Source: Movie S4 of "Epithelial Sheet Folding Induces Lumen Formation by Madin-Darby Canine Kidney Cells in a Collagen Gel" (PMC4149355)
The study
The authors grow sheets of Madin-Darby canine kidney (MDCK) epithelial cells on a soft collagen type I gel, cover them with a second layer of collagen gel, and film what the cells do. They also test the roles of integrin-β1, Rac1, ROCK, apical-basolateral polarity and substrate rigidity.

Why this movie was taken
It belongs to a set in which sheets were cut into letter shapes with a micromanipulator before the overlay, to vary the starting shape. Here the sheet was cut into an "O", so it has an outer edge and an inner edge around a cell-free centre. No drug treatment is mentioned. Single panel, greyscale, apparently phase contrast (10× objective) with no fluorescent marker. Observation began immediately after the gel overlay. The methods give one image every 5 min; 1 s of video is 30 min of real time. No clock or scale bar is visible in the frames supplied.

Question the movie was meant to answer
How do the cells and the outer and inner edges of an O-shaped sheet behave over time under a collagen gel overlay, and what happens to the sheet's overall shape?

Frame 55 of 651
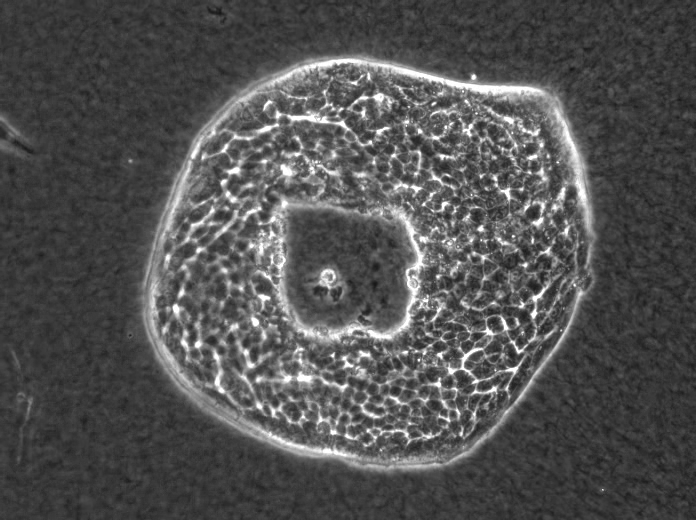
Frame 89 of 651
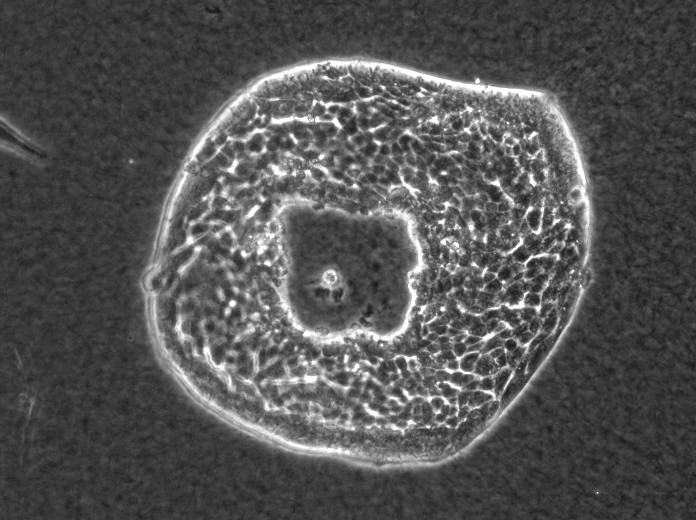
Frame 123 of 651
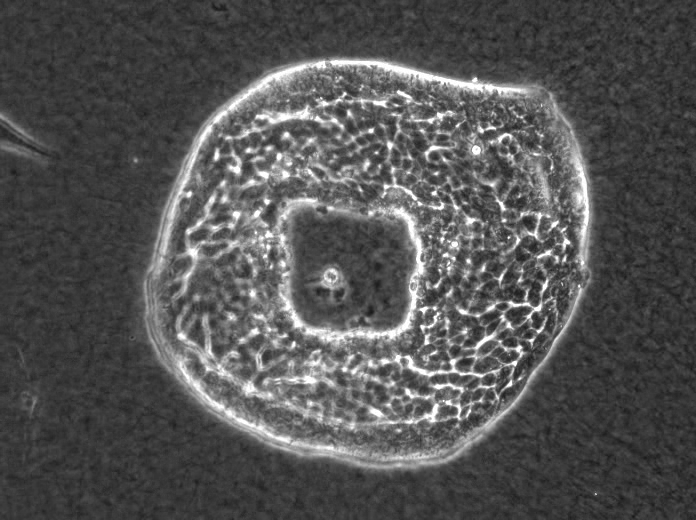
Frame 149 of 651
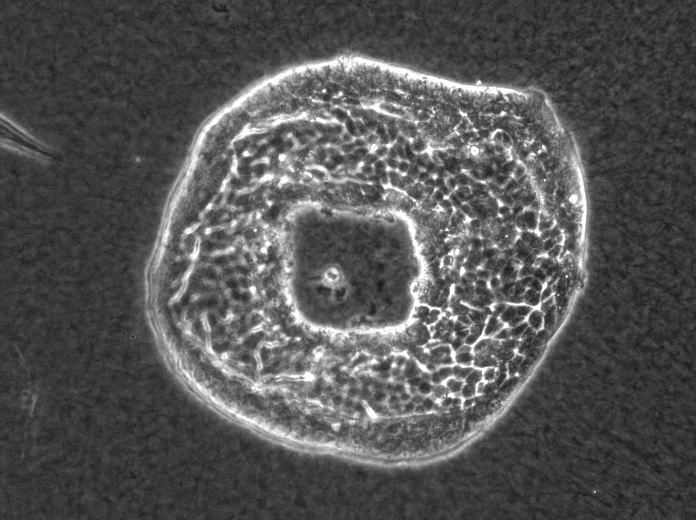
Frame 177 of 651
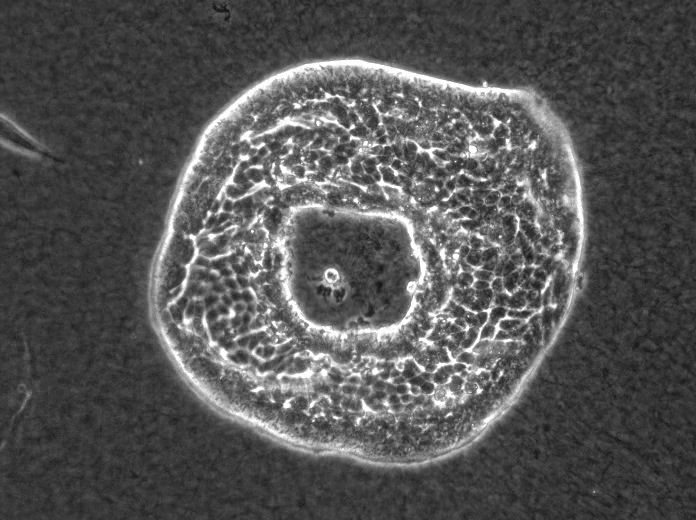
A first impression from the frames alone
The two rims of one sheet respond at different times and reach: the inner front starts later and travels less far. Seen: a granular band with a sharp inner limit advances from the outer margin from about frame 55-89. A comparable collar around the gap is only hinted at by frames 89-123 and becomes continuous at about frames 177-229. The fronts meet nearer the hole than the outer margin. Both rims belong to the same sheet under the same overlay, so a global cause such as gel composition cannot alone explain the difference. Inference: rim curvature could matter. An outer rim shortens as it folds inward over its sheet, whereas a hole rim must lengthen as it folds outward, so stretching a cohesive edge could resist folding. Cutting damage or local density are alternatives.

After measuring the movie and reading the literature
Inner rim folds less far; start unclear
In one ring of kidney cells covered with gel, the fold from the hole reached less far by 8 h than the fold from the outside in 8 of 8 sectors; whether it also starts later is clear only along the bottom, and the cause was not tested.

Under a collagen overlay an MDCK sheet folds back over itself from its free edge; vertical sections of an ordinary colony show this (Fig 2). The O-shaped sheet has two free edges. The first reader saw the inner front start later and travel less far, and suggested that a hole rim resists folding because it must stretch. The cause could not be tested: no movie varies hole size, cut damage or rim tension, and this is one hole in one sheet.

The shorter reach is seen. The authors drew both fronts on this sheet in Fig S2A. From my digitising of those lines, at 8 h the outer front is 43.7 px deep and the inner 26.1, deeper outside in 8 of 8 sectors, though by only 3.7 px on the right. At 12 h they meet at the bottom about 30% of the ring width from the hole, near the seam in the movie at frame 301.

The later start holds along the bottom and is otherwise undecided. There the outer band appears by frames 41-67 and the hole collar by about 101-131, and at 4 h the outer line is deeper in 3 of 3 lower sectors. Over the whole ring it is 4 of 8, with equal means. That equality is itself weak: the inner depth seems to shrink in 4 of 8 sectors between 4 and 8 h, so the 4 h line was probably drawn too deep there. My texture measure favours a later inner start, but the hole margin had weak contrast from the first frame and the microscope was refocused at frames 155-157. The outer rim is also uneven: its lower-right band is clear only at 123-163. A colony without a hole starts unevenly too.

Curvature is neither shown nor excluded. In the E sheet, 2 of 2 notch tips were about 36 px deep, near the sheet mean of 34, with arm tips at 23-35 but two straighter edges at 44 and 52. L and V were judged by eye only. Part of the reach difference is geometric: at 8 h outer/inner is 1.67 in depth but 1.23 in swept area per rim length. Cut damage, crowding or ring tension could supply the rest (inference).

The paper plots both fronts but, in the passages read, does not compare them. Edge geometry is known to affect flat MDCK migration (PMC4831833; PMC12527913). What is left is a single-sheet comparison already visible in Fig S2A.

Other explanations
1. Stretching a closed cohesive rim resists outward folding (the first reader's idea), about 25%. Untested for a closed hole. 
For: shorter inner reach in 8 of 8 sectors at 8 h; ROCK inhibition speeds folding in ordinary sheets (Fig 4), so contractility can oppose it. 
Against, weakly: in the one measured sister sheet (E, 4 h) the two notch tips are 36.2 and 36.5 px deep against a sheet mean of 34.3 (SD 11.2), and arm tips are 23.2, 35.2 and 30.6. 
Not against: two straighter E edges were deeper than the notches (lower back 52.3, bottom 43.9), one equal (upper back 35.5) and one shallower (top 23.4), so the E data do not separate curvature from local variation. Notches are open contours and neighbouring fronts merge there. 

2. Detection artefact as the main reason for the apparent LATE START (a separate question from reach), about 35%. 
For: refocus at 155-157; low inner baseline contrast. 
Against: at the bottom the outer band precedes the hole collar by eye, and that collar is visible before the refocus; the lower sectors are shallower at the hole at 4 h in the authors' own tracing, 3 of 3. 

3. Global gel or overlay cause, under 10%. Against: both rims share one overlay. A local gel or adhesion difference is not excluded.

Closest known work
Nearest: PMC4149355, the source (opened: checks and figures above): same sheet, both fronts drawn in Fig S2A. Left as new: only the explicit comparison of the two rims. 

PMC4831833 (opened): MDCK and MCF7 sheets released from circle, square and cross stencils; sharp convex boundaries migrated more slowly than concave or straight ones. Same: edge geometry alters edge speed. Differs: planar outward spreading, no overlay or folding, and the direction is opposite to a 'concave is slower' rule. 

PMC12527913 (opened): MDCK gap edges crawl at convex and use purse-string movement at concave edges. Same: curvature-dependent edge behaviour. Differs: gap closure, not folding back under gel. 

Not opened, abstracts only: PMC10482382, PMC6398478, PMC9256595. 

Six searches returned no paper comparing inner- and outer-rim folding of an overlaid sheet.

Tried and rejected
- Single-angle radius-time kymographs at 18 angles: border network makes streaks; the front is not separable at most angles. 
- Texture measure behind each rim: favours a later inner start, but the hole margin begins low or noisy and the refocus leaves a step, so I report it and do not rely on it. 
- An earlier reading of mine, that the inner front starts equally and then stalls from 4 h: dropped after checking sectors, because 4 of 8 inner sectors appear to retreat between 4 and 8 h. 
- An earlier reading of mine, that E notches speak strongly against curvature: weakened, because two straighter E edges were deeper than the notches. 
- First hole segmentation caught debris at some frames; its areas are not used. 
- Frames for 4, 8 and 12 h (about 100, 201, 301) were matched by eye, not by registration. 
- Polygon reading is manual; errors of several px are possible. No micrometre scale was established. 
- No calls remained for an independent blind trace of the inner front or for measuring the L and V edges.

